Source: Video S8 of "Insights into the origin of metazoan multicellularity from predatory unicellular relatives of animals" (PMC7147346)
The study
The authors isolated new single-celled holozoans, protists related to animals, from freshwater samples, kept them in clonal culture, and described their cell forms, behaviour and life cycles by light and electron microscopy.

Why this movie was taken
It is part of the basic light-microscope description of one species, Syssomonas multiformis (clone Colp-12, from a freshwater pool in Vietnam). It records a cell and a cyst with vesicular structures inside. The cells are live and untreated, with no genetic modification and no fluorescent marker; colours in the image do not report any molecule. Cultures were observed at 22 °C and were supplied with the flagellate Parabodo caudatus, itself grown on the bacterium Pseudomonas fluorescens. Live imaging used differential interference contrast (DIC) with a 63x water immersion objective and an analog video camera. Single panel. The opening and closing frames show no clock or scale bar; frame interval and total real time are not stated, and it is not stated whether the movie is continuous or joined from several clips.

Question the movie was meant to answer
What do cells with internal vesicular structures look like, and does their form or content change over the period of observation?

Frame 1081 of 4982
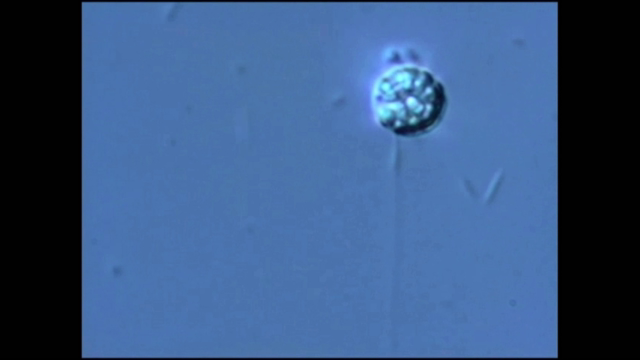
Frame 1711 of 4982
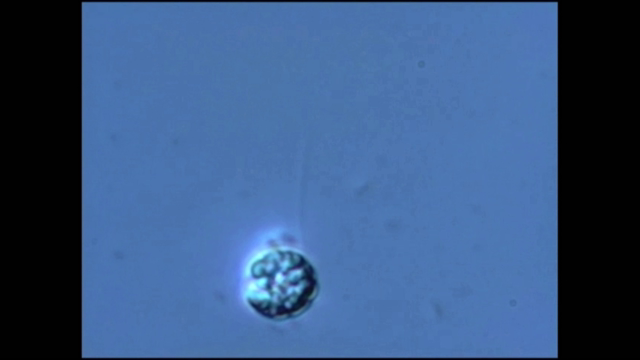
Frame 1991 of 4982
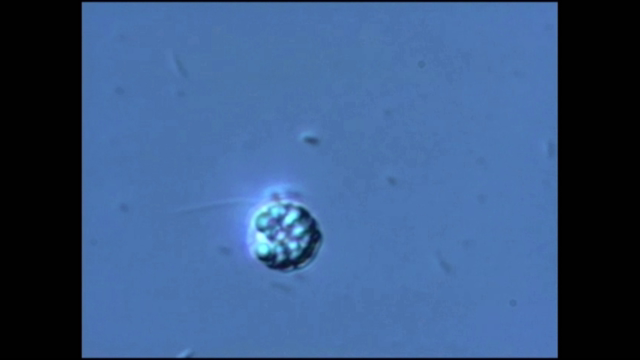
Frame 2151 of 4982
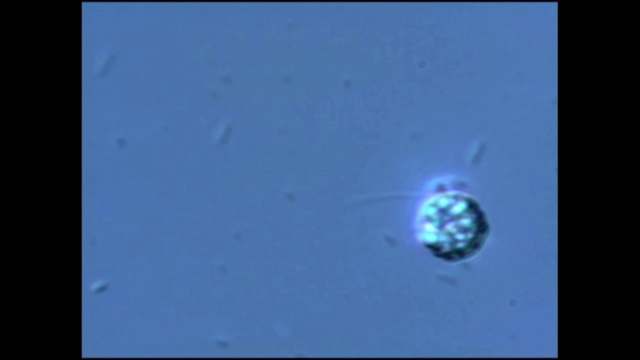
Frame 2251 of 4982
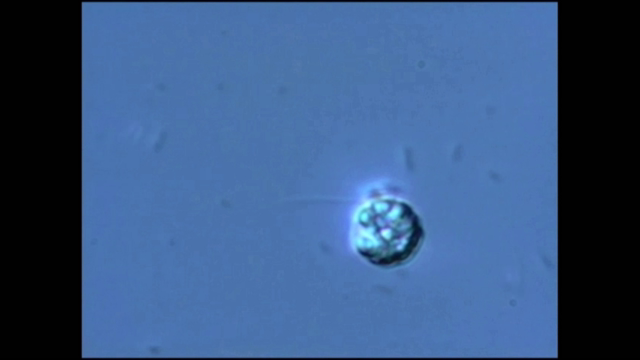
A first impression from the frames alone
The visible flagellum shortens with angle swept, not with elapsed time, which fits winding under the cell followed by a separate withdrawal phase. Seen: the flagellum points down (1081), right (1423), up (1708), left (1991-2277) and down again (2704-2846), always in one direction, while the outer material and body do not turn. By my earlier estimates, the protruding length falls from about 45 to 25 µm over the first half turn and to about 15 µm over the next quarter turn. It stays at about 14-15 µm while the direction is held (1991-2251). Inference: about 20 µm lost per half turn and 10 µm per quarter turn both imply wrapping at a radius of about 6 µm. That is just inside the 7.5 µm cell radius and is what a filament wrapped on the glass under the body edge would give. Resorption alone would not be expected to stop when the sweep stops. The last quarter turn removes only about 4-5 µm, and the stub shortens further near 2989 with little new sweep, so a second process, true withdrawal or a tighter coil, may take over. A companion movie of the species shows convolution of the flagellum under the body. The coupling of length to angle, and the two phases, are what would be new.

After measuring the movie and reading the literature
A cell winds its flagellum around itself
A round single-celled relative of animals loses its tail in a way that looks like winding it around its own stationary body: the visible tail shortens mostly in step with the angle it sweeps, though a slower loss over time is not excluded.

The strong form of the claim, that length depends on angle and not on time, did not survive. When angle and frame number are fitted together, automatic tip positions leave both terms (-3.9 µm per radian and -0.70 µm per 100 frames), and so do hand traces after frame 1873. The glass-facing side, where a coil would be seen, cannot be viewed in this movie.

What remains is still clear in this one cell. Syssomonas multiformis is a predatory single-celled relative of animals. Here a round, vesicle-filled flagellate loses its flagellum before becoming a cyst-like body. After correction for stage movement, the flagellum points down, right, up, left and down again. Its visible length falls from about 39 µm at frame 1342 to about 8 µm at 2755. By hand trace the loss is 6.6 µm per radian (28 frames, R2 0.98; 0.88 against frame number). During the pause at frames 1873-2233 length is 16.1 ± 0.8 µm, with a slow fall of 0.3-0.4 µm per 100 frames, several times slower than in the sweep that follows.

An independent geometric check supports winding. A string leaving a drum points along a tangent. The flagellar line first points almost straight out from the centre (offset 2 µm or less), then runs at an offset of 6.4 ± 1.3 µm, always on the trailing side; shifting the assumed centre does not change this. That matches the radius implied by the length loss and is just inside the body radius of about 7.4 µm. The body does not turn by more than about 8 degrees.

Two other cells, both in Video S4, also sweep as they shorten. One gives 5.5 µm per radian (R2 0.98), turning the other way on screen. The other, captioned as simple retraction, fits less well (R2 0.84-0.90) with one drop that the sweep does not explain. So the pattern is clear in two of three cells measured, and is not unique to the captioned convolution.

The reader's separate final phase is not supported: the last stub is lost in the halo, and the last quarter turn removes 7-8 µm, not 4-5 µm.

The biology is already in the source paper, in its text, the Video S4 caption and Fig. 3d,e; Fig. S1E shows what appears to be the same cell before winding. Coiled retracted cilia are known in chytrids. What is added is a measurement, and this mode in a vesicular cell. Whether the coil is outside or under the membrane, how much is also withdrawn, and what drives the sweep are untested.

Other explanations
1. Winding plus slow concurrent withdrawal or resorption: about 0.45, a variant within the best explanation. For: the time term of about 0.2-0.8 µm/100 frames and the slow loss in the pause. Against: the time term vanishes for hand-traced tangent lengths.
2. Straight withdrawal or resorption as the main process, with an unrelated swing: about 0.12. For: the time term; in the companion cell's late part (1723-2251) angle and time cannot be separated (hand R2 0.87 and 0.90; auto 0.75 and 0.75); the cell captioned as simple retraction also sweeps and leaves the margin off-centre by 4-7 µm, so these signs are not unique to convolution. Against: slope and offset agree on the same radius, and near-arrest in the pause.
3. Coil inside the cell beneath the membrane rather than outside: about 0.35, overlapping 1. Fig. 3e shows a peripheral internal axoneme. This movie cannot decide.
4. Whole body spinning: below 0.02.
5. Missing length is a distal part out of focus: about 0.05. Frames with sharp tips and sharp glass-level bacteria give repeatable lengths; blurred frames 1711 and 1828 were excluded.
6. Winding, then a distinct withdrawal phase: about 0.25. The paper describes that sequence in general; the late stub here is not measurable.

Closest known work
PMC7147346 (source, opened) is nearest: same species and same process, convolution under the body then spiral retraction, with micrographs. Left as new: a measured length-angle slope that matches the body radius, and this mode seen in the vesicular cell.
PMC12659703 (opened): after retraction in chytrid zoospores the cilium-centriole complex is coiled inside the cell body; cites Koch 1968 and Venard et al. 2020. Same: a whole flagellum taken in as a coil. Differs: fungal, fixed expansion microscopy, no length against angle in the passages read.
PMC7944584 (Venard et al. 2020): tried, not in the open collection. From memory this literature names a 'lash-around' retraction; a lead only, and it could remove what novelty is left.
PMC7895527 (opened): choanoflagellates retract the flagellum under confinement within minutes; no winding in the passages read.
PMC4819266 (abstract only): Naegleria basal bodies; not close.

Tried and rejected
A fully automatic line fit was captured by the bright halo (a check gave no output; a check unstable), so hand traces with a contrast-based tip check were used. Blurred, crossed or view-clipped frames were left out. The automatic fit of the late stub failed, so no two-phase claim is made. 'Angle instead of time' was rejected as too strong after the joint fit. The claim that the retraction-captioned cell only partly follows was first made by eye and then measured: angle still beats time, with scatter. No exactly repeated frames among those kept, but only every ninth frame was available and frame timing is unstated. Literature searches found no measured length-angle relation; they cover titles and abstracts only.

